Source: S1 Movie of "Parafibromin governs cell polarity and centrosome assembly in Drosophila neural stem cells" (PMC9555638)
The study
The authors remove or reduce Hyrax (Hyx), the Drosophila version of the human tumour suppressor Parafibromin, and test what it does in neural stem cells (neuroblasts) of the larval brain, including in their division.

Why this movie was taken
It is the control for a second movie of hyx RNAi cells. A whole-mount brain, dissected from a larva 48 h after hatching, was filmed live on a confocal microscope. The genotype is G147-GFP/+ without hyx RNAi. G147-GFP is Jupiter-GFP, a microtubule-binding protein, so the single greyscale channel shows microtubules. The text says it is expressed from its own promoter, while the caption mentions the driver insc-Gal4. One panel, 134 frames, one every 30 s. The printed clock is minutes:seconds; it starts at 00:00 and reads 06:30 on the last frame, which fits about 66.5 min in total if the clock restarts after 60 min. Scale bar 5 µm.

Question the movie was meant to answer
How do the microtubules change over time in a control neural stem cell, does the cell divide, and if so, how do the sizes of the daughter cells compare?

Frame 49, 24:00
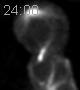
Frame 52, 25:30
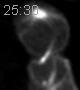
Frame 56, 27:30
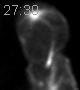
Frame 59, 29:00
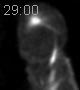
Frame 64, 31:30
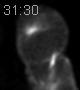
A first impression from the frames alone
Dominant microtubule organiser changes from apical to progeny-facing within one interphase. Seen: Jupiter-GFP is a bright focus at the cortex opposite the progeny (22:30-29:00), lies deeper and to one side of the nuclear zone (31:30-34:00), is a weak patch lower on that flank (36:00-38:00), and a dominant array is progeny-facing from about 43:30 to the end. Known: earlier notes cite work in which the active centrosome usually stays apical, with detachment in 4 of 68 control neuroblasts. Inference: the active centrosome travels around the nucleus, the whole cell rotates, or the apical centrosome goes quiet and the second one takes over. The progeny-facing patch at 00:00 hints that this position could recur each cycle. If it were real in an unperturbed cell, the next division axis would need another memory, such as progeny contact. The focus cannot be followed at about 38:00-42:30, so identity across the gap is unproven.

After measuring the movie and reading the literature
Stem cell's microtubule hub moves towards its daughter
In one filmed control fly neural stem cell, the bright microtubule hub left the pole opposite the new daughter, moved down one side of the cell as the nucleus moved the other way, and faded, after which a strong array formed beside the daughter and stayed there.

What could not be tested comes first. There is no centriole marker, no z-stack and no second control cell, and my trackers could not follow one object across 38-42 minutes. Everything here is one cell and one transit.

A fly neuroblast usually keeps one active centrosome at the pole opposite its daughters throughout interphase, where it helps set the next division axis. In this control cell the microtubule hub does not stay there. After cytokinesis it is bright at the pole opposite the new ganglion mother cell. Between 28 and 38 minutes it moves down the left flank at 10 degrees per minute, from 117 to 218 degrees, where 270 is the face touching the daughter; a hand list and a fixed-rule tracker agree. The nucleus ends opposite, having passed along the right flank. The hub is bright for most of the journey and then fades; by its end other spots are nearly as strong. For about four minutes only weak puncta and short filaments remain on the lower left. A blob beside the daughter appears at 42-43 minutes, strengthens and lasts to the end.

The observation is therefore confirmed; the choice among the reader's three explanations is only partly settled. Movement of the active hub is well supported up to the lower flank. Whether it then rebuilds the progeny-side array, or hands over to the second centrosome, is open. The source's fixed controls show that a second centrosome can sit on the opposite side. Rigid rotation of the whole cell fits poorly, because the midbody moves a little and returns. Turning of nucleus and cytoplasm inside a still cortex is possible; texture tests did not decide.

An array on the lower flank is also present before the filmed mitosis and dissolves before the spindle forms. That end position is thus seen twice, but only one movement was filmed, so recurrence is untested. The other movie is a mutant and cannot test it.

The source paper uses the movie only for daughter size. Its stills stop at 25:30, before the movement, and its fixed controls draw one aster at the top. The nearest paper opened reports an apical active centrosome in 29 of 29 live controls, and detachment when Spd2 is raised. What is left as new is a nominal control cell whose hub moves while bright and where a strong array reforms by the daughter. Several founding papers could not be opened, so rare control cases may already be in print.

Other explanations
(1) Hand-over: the first organiser goes quiet on the flank and the second centrosome, or non-centrosomal nucleation, makes the progeny-side array. For: disappearance then regrowth; the mother centriole is known to move basally; the source's own fixed control interphase cell shows two Asl dots at opposite sides (S5D Fig). Against: the bright focus still travels about 100 deg first; the second centrosome normally matures only at prophase. About 30%.
(2) Rotation. Rigid rotation of the whole cell: midbody contact shifts about 25-30 deg, then returns while the focus continues, which argues against it; but the midbody may be held by the daughter. Rotation of nucleus plus cytoplasm inside a fixed cortex is NOT excluded: the nucleus ends opposite the focus, as that predicts, and would be a mechanism of relocation. Texture tests: cortex summed to -3 deg, but a static outline could dominate; the nuclear band summed to +36 deg with scattered steps and correlation of 0.3-0.6 after frame 69. An injected 9 deg turn of the real next frame was recovered in 23 of 23 (cortex) and 21 of 23 (nucleus), so the method works on whole-band turns, yet it cannot separate a static outline from a non-rotating cortex. Rigid turn or 3D tilt about 10%.
(3) Only a focus change, with the apical aster unseen out of plane. For: no z data; dimming. Against: continuous in-plane motion before dimming; a neighbouring region changes only from about 33 to 29. About 5%.
(4) Midbody microtubules feeding the new array. For: adjacent, fading as it appears, and the tracker's midbody-sector peak merges with it at frames 85-95. Against: the array lies in the nucleus-GMC crescent and brightens for about 10 min afterwards (to frame 107). Low.

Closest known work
Nearest, PMC10074082 (opened): live control NBs, one centrosome kept nucleating near the apical cortex in 29 of 29; with fzr RNAi or raised Spd2 (about 21-90%) it lost nucleation, detached and wandered. Same: leaving the apical side and losing nucleation. Different and left as new: here a nominal control, the focus is bright for most of the move, and a strong progeny-side array reforms within interphase.
PMC7433902 (opened): control movies with Jupiter and centriole markers describe the daughter centrosome as active and apical throughout interphase; the mother matures basally at prophase. Opposite outcome.
PMC10959756 (opened), review: the inactive mother centriole travels apical to basal by Kinesin-1. Here the bright organiser moves.
PMC6138640 (opened): the last-born GMC helps set the division axis; the passages read do not report aster relocation.
Not obtained: Rebollo 2007, Rusan and Peifer 2007, Januschke and Gonzalez 2010, Lerit and Rusan 2013, Hannaford 2022. The "4 of 68" control count in the first reader's notes was not found in any text I read; if right, detachment in occasional controls is already known.

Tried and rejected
Circle fitting failed in mitosis and around frames 59-67, so a hull centroid with an eye-read lower boundary was used. A greedy linker lost the focus at frames 71-72 because of its step limit; its 5.3 deg/min fit was discarded. The hand-listed maxima were replaced by a fixed-rule tracker, which agreed. Backward linking did not reach the same object. The perinuclear weighted centroid across the gap (176 to 257 deg) may include midbody signal and is not used as proof of identity. Rotation by texture stayed inconclusive. S2 neighbours gave no valid control. An earlier wording that the array probably recurs each cycle was dropped.

